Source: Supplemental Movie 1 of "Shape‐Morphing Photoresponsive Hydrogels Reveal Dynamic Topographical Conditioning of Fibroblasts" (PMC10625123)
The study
The authors made a hydrogel whose surface shape can be changed with light while cells are on it. It is a spiropyran-containing pNIPAM gel with a thin elastomer (SBS) top layer, coated with fibronectin. Blue light (455 nm) through a mask shrinks the gel locally and makes shallow grooves or pits; in the dark the surface becomes flat again. They use it to test how normal human dermal fibroblasts deal with a changing surface.

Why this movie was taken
It is the live view of cells given one round of actuation (1 × 5 h, grooves 90 µm wide), after overnight adhesion on the flat gel. The supplement says "after 1 round of actuation"; it is not stated how the printed clock relates to the light period. Single panel, greyscale, apparently transmitted light, with no fluorescent marker; the groove positions are not marked. The clock runs from 0 to 9 h, with about 37 distinct frames (roughly one per 15 min if evenly spaced). Scale bar 200 µm.

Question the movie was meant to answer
How do the attachment, shape and position of fibroblasts behave over hours on a surface given one round of groove formation?

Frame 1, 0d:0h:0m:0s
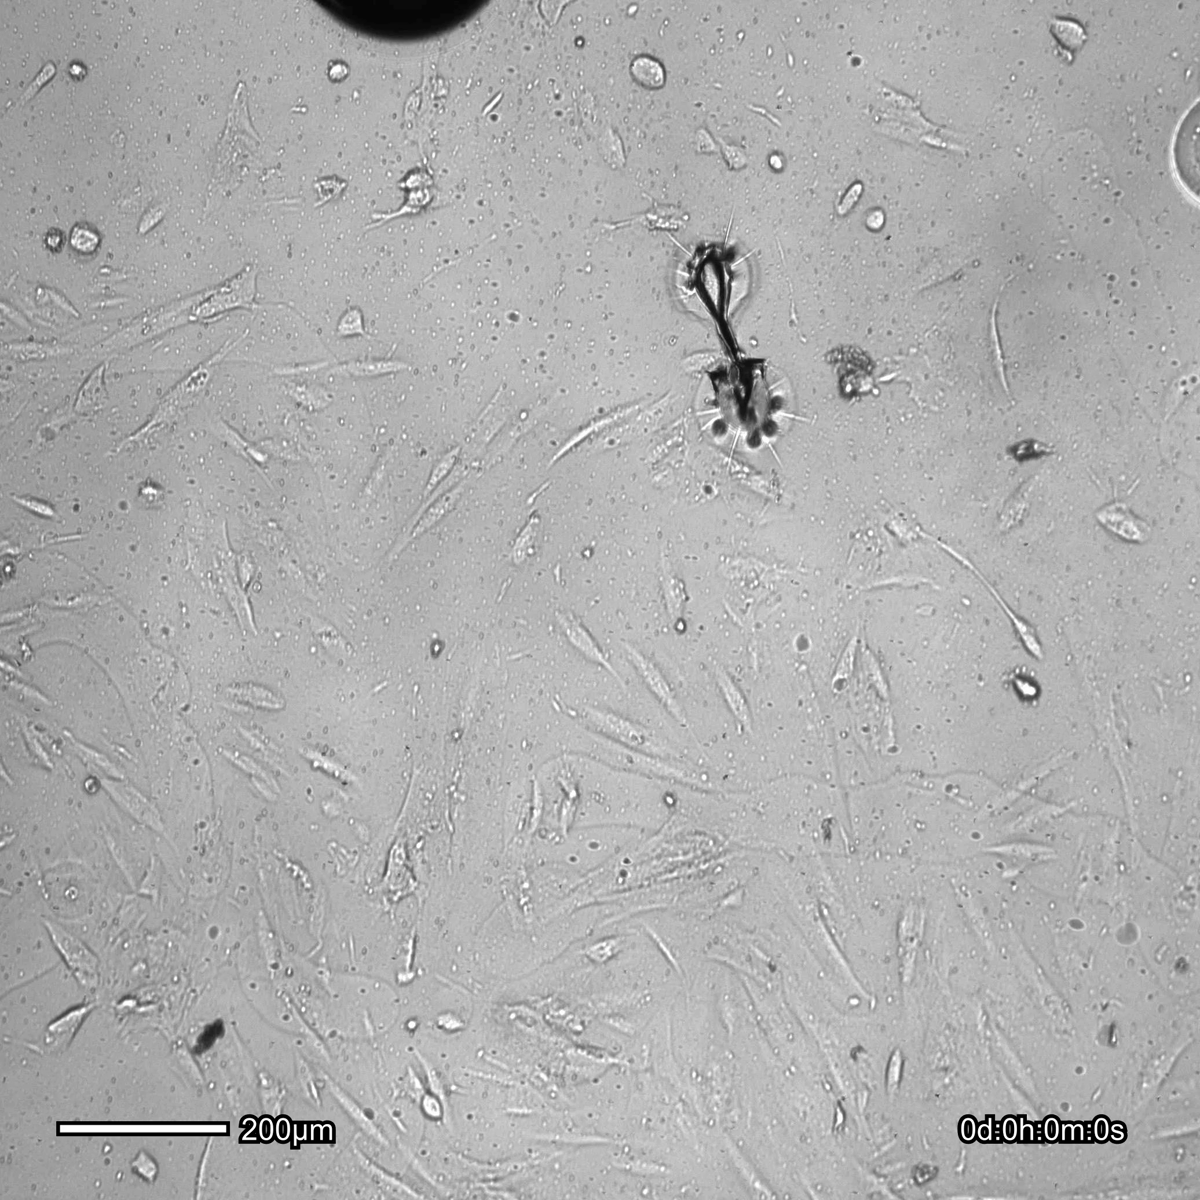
Normal human dermal fibroblasts are gripping a fibronectin-coated elastomer skin over a light-responsive gel. From other work, such cells bind fibronectin through integrins, which cluster into focal adhesions and couple to contractile actomyosin bundles. A fibroblast crawls by pushing out a lamella, anchoring it, pulling on it and releasing its rear, so its shape reflects the balance between grip and pull. Grooves 90 µm wide are about as large as a cell is long, so reshaping the surface could bend, strain or reorient a whole cell. The experiment asks whether adhesions hold and adjust, or whether cells round up, let go or move.

At clock zero most cells are attached and polarised: they are flat, low-contrast spindles, many roughly 80–150 µm long, as expected after overnight adhesion. Neighbours lie parallel in local patches, but the patches point in different directions, so no common groove axis is evident. Cells are denser away from the dark, spiked structure, which is probably a defect in the film. One cell beyond it stretches over about 200 µm, its body joined by a thin process to a broader end, perhaps a rear that has not yet released. A minority are compact, bright and rounded, so weakly attached, dividing or dying; a single frame cannot say which.

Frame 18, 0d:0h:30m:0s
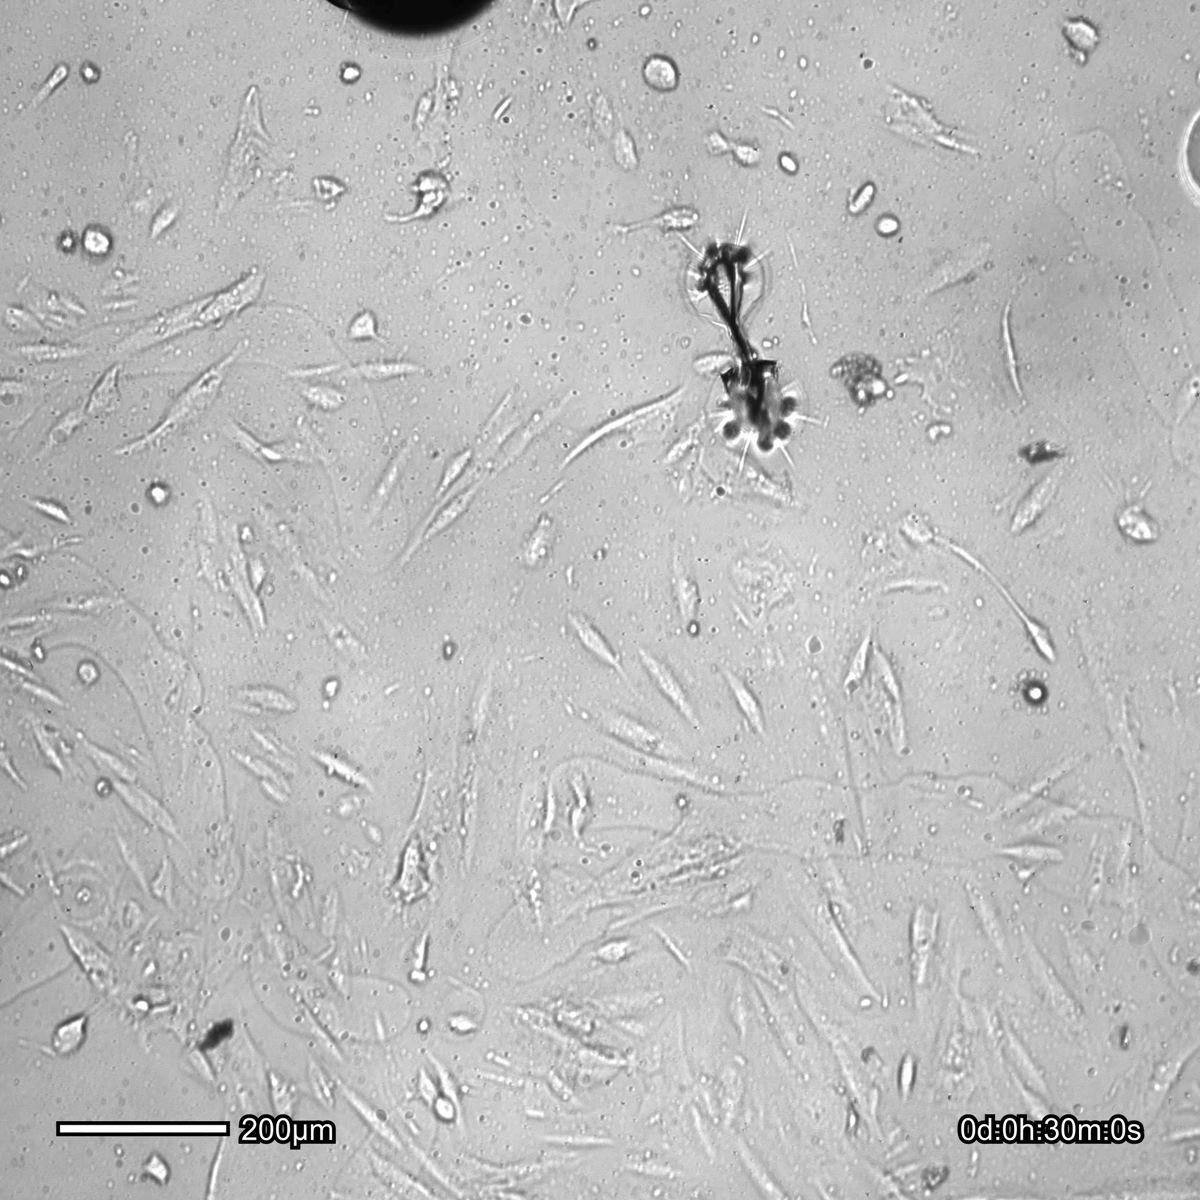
Most fibroblasts keep their grip and polarity over this half hour. The spindles hold their lengths and their angles to their neighbours, and the shared shift of about 14 µm also carries the film defect, so it is drift of the sample or stage, not migration. Dermal fibroblasts elsewhere often crawl only about 5–15 µm in 30 min, so little displacement is expected even from motile cells.

A few cells do change the balance between grip and contraction. At the edge of the dense region, one elongated cell shortens by 15 min into a brighter teardrop with a pointed end, and a cell on the sparse side becomes more compact. Both have probably lost adhesions while actomyosin pulled the cell body in; early mitotic rounding is another possibility. The long cell's broader end also gathers into a compact knob, yet its process stays taut and its body hardly advances, so it has not released. Sharper focus exaggerates some outlines. No common alignment or groove-width banding has appeared.

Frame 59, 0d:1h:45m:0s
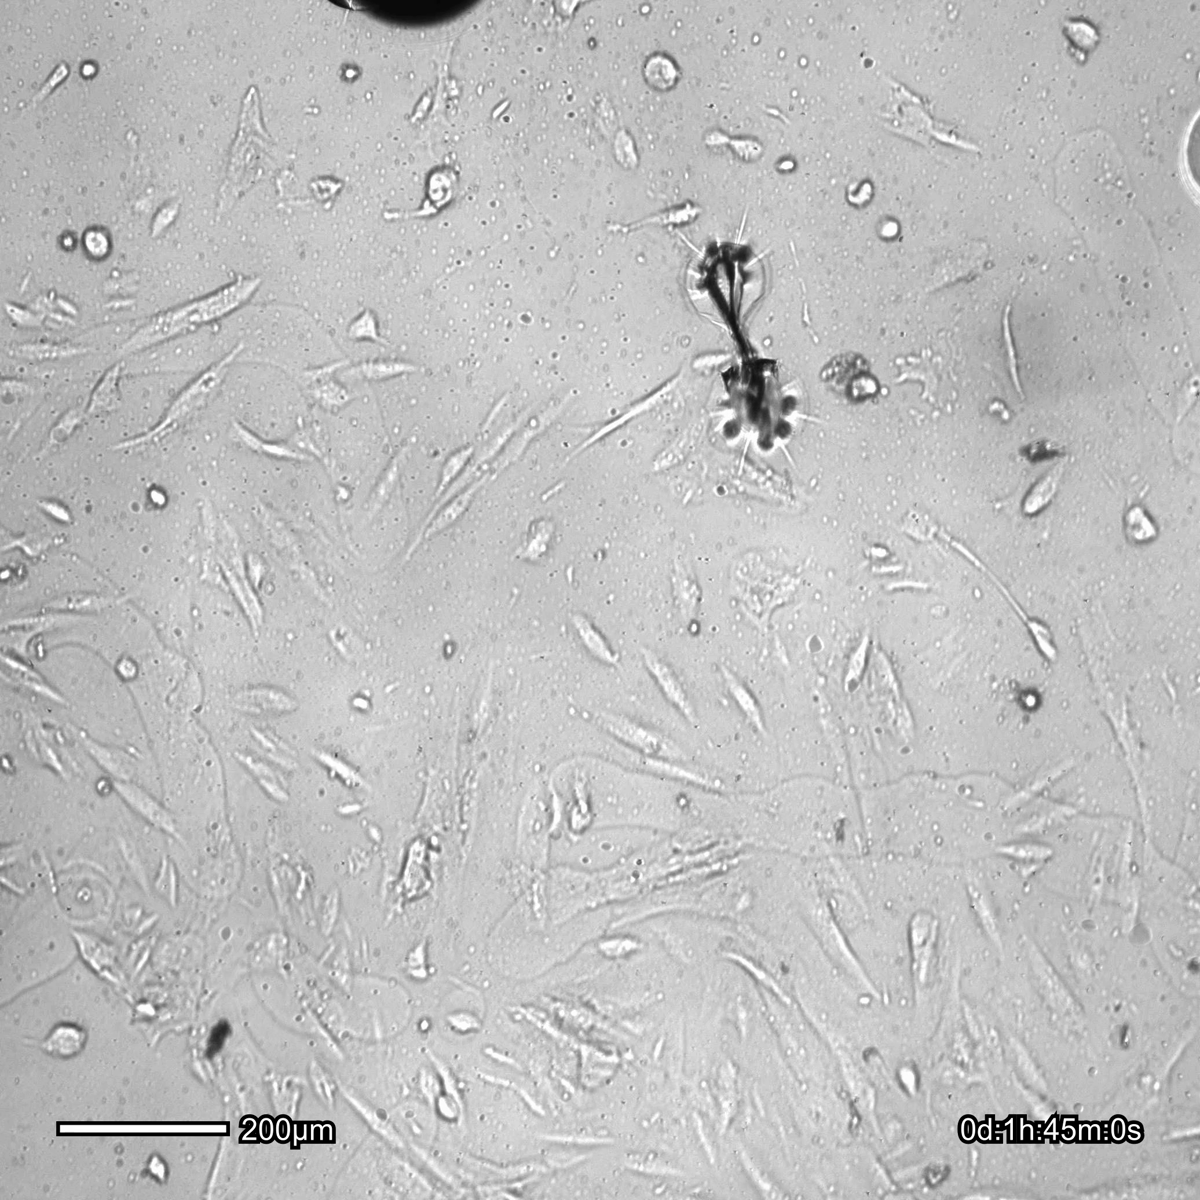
Most fibroblasts still hold their positions and directions, so adhesion and polarity persist while individual cells rebalance spreading against contraction. The film defect stays in place over this interval, so stage drift explains little of the change.

On the sparse side, a spindle and the already compact cell pull in further and become more refractile; actomyosin is probably drawing in edges whose adhesions have weakened. A third cell there, bright with a curved process, thins that process until its tip is a small patch joined to the body by only a faint strand, so the tip grips while cytoplasm leaves the neck. The teardrop cell loses its original point by 45 min and rounds, then by 1h30m shows a short point on the opposite side, so its remaining hold has switched ends. Among the central cells, one tapered spindle also draws in its thin tip slightly and becomes smoother, which is early contraction. The long cell's knob flattens back out while its process stays taut, but the neck between them narrows, so that junction may be the weak point.

One small refractile body shifts about 65 µm between 30 min and 1h, then stops, probably a loosely attached cell or fragment carried passively. No common alignment appears, and the groove response remains undetermined.

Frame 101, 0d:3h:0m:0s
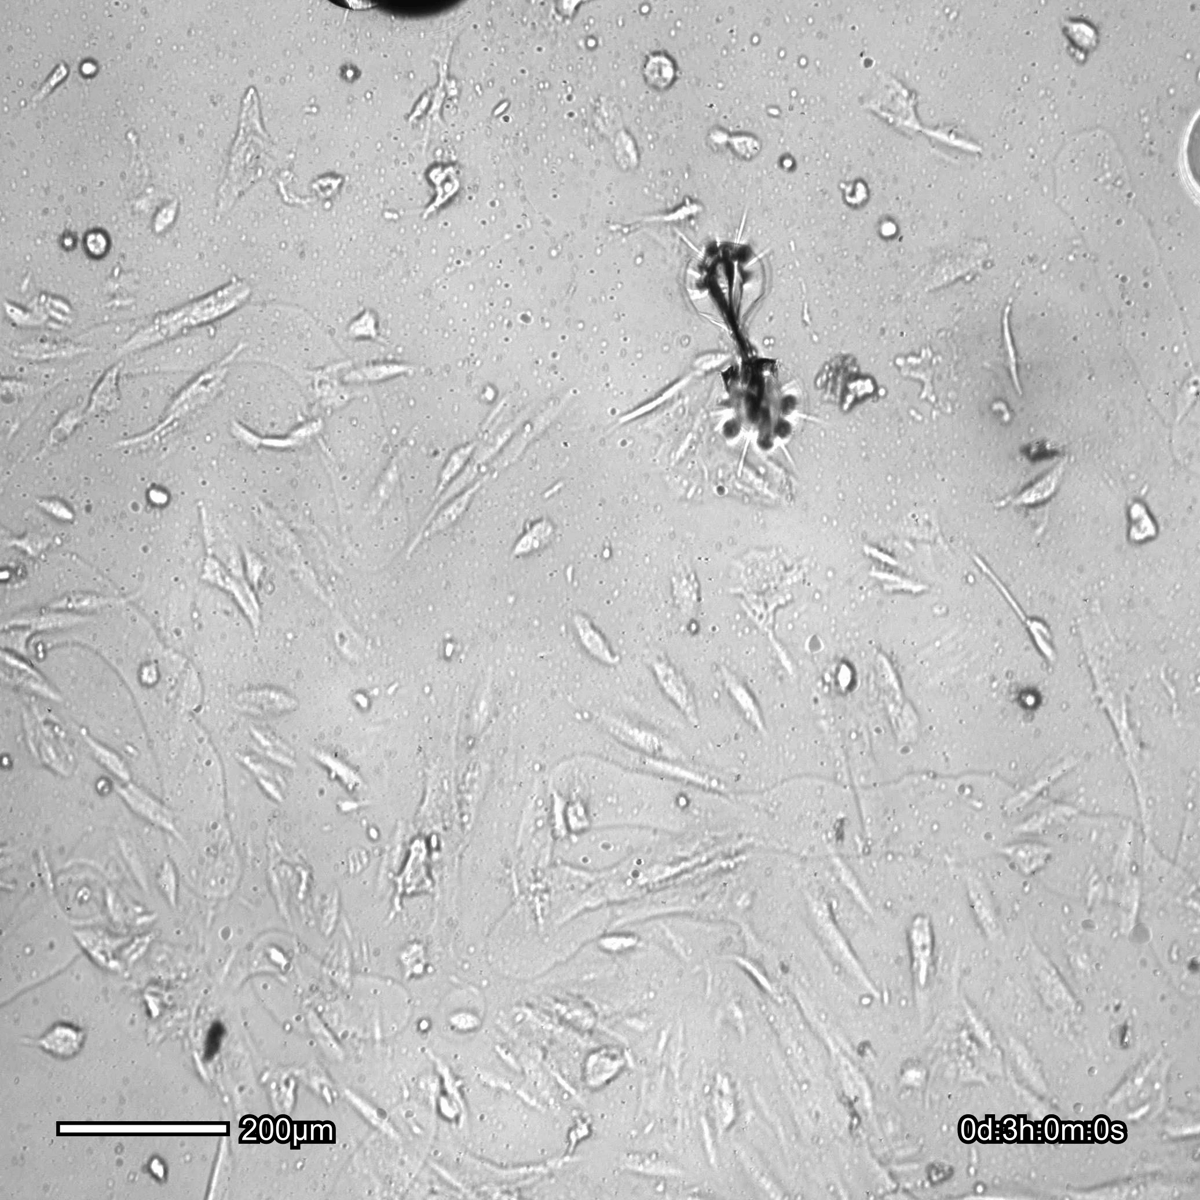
Adhesion holds across the population, but single cells now release and regrip. The clearest case is the long cell: between 2h and 2h15m its thin process lets go of the broader end, and the cell shortens from about 225 to 155 µm. The process then stays straight and the body barely moves, so the lost grip has not become forward travel. The fast step suggests that tension outran the adhesions there; fibroblasts elsewhere also retract narrow trailing edges abruptly (PMC10881163). A faint patch remains, either membrane left behind or a separate cell the process had been touching.

A spindle beside the film defect also draws in its far end by about 60-70 µm, but the end nearest the defect does not visibly advance, so this is shortening rather than crawling toward it. Among the central cells, one spindle contracts gradually into a bright oval, probably detachment or mitotic rounding, since no division is visible.

Other cells extend. A flat, granular central cell gains a process about 60 µm long: a thin rod appears near it by 2h and joins it by 3h. On the sparse side, a leaf-shaped cell puts out thin processes, so retraction is not general. No shared axis emerges that would implicate grooves.

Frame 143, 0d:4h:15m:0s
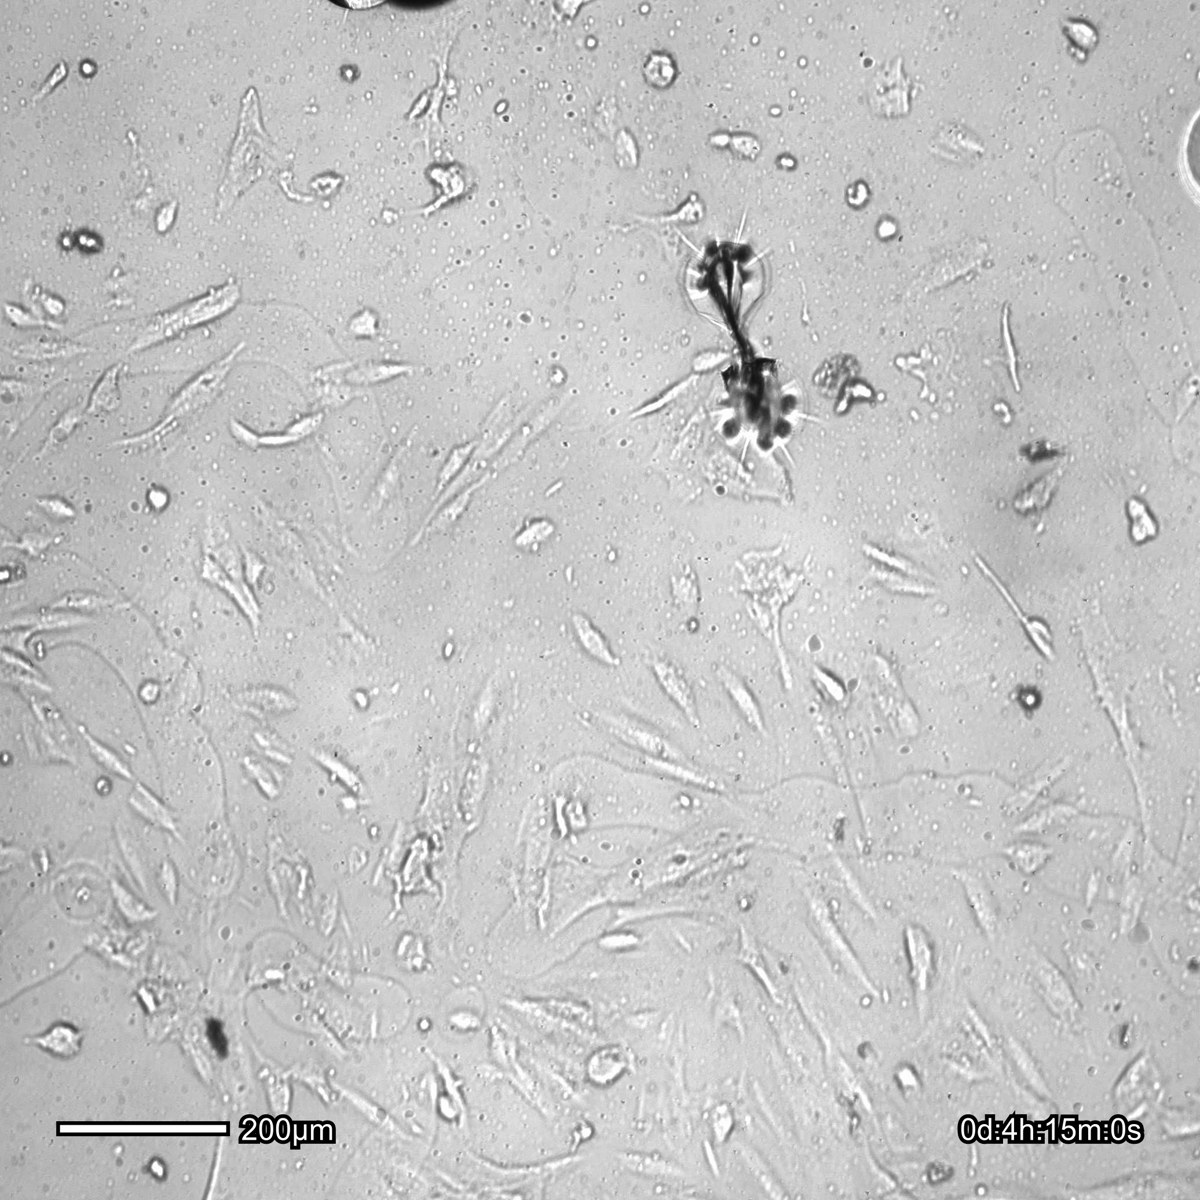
Contraction proves reversible in at least one fibroblast, while the population keeps its grip. The bright oval among the central cells elongates again between about 3h15m and 3h30m and stays a short, pointed spindle through 4h15m. It remains a single cell, so my earlier reading of detachment or mitotic rounding now looks wrong. Its adhesions probably weakened only locally, then re-formed as its edges pushed out over the fibronectin.

Links can also fail quickly. Far out on the sparse side, an elongated structure of about 140 µm parts by 3h15m into two bodies roughly 100 µm apart. Both then broaden and stay attached, which suggests two cells losing a contact under tension; late separation of daughter cells is possible. The leaf-shaped cell withdraws the thin processes it had extended, so that spreading was temporary, and the spindle beside the defect draws its rear in slightly further.

These changes are scattered and take different directions, so they still show no groove axis.

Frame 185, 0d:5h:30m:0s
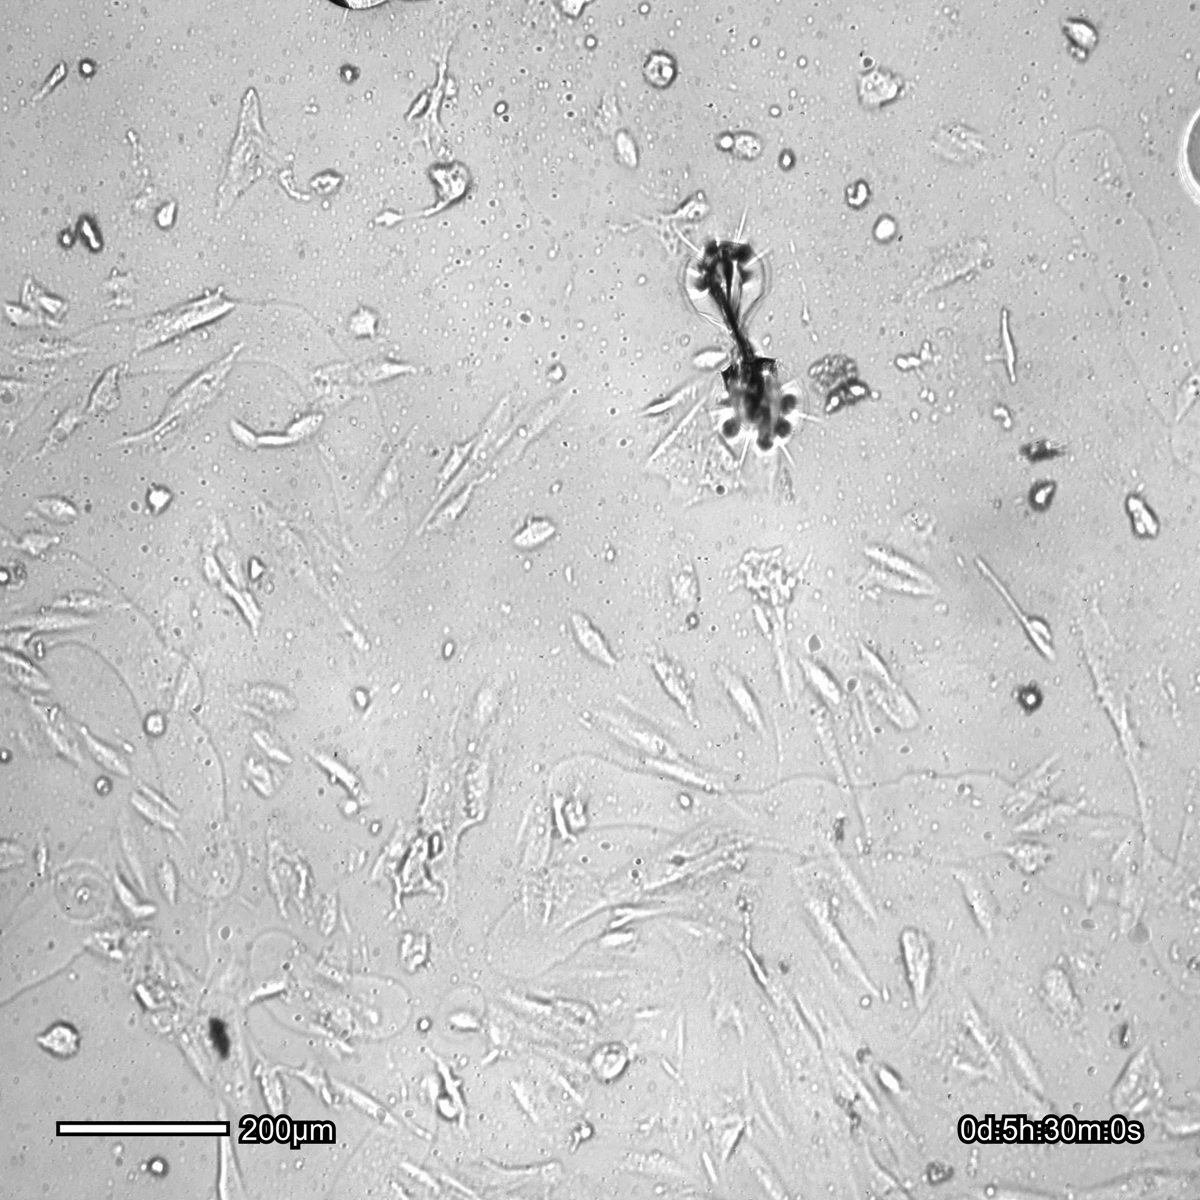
Fibroblasts keep trading spreading for contraction cell by cell, while most hold their grip and direction. On the sparse side, a leaf-shaped cell beside dark debris rounds up: it narrows to a teardrop by 4h45m, then draws in its pointed end, going from about 75 to 35 µm with little displacement. The gradual, in-place retraction suggests adhesions yielding to actomyosin tension one after another. Mitotic entry or early death remains possible, as neither division nor clear blebbing is visible. The spindle beside the film defect contracts as well: by 5h30m its body is only about 30 µm long, with a thinning strand still running toward the defect, so its forward grip is failing too.

The reverse happens among the central cells: the short, pointed spindle that had recovered from an oval lengthens from roughly 55 to 75 µm and becomes less refractile. Its re-spreading is therefore sustained, which further weakens detachment or mitosis as explanations. The patch at the tip of the curved process also broadens, from about 18 to 33 µm, while the stub on the cell body keeps its length. Either cytoplasm is flowing back through the strand or the patch is spreading on its own adhesions.

The long cell's process stays straight without further release. Opposite changes in nearby cells argue against one synchronous substrate response, though local groove effects cannot be excluded.

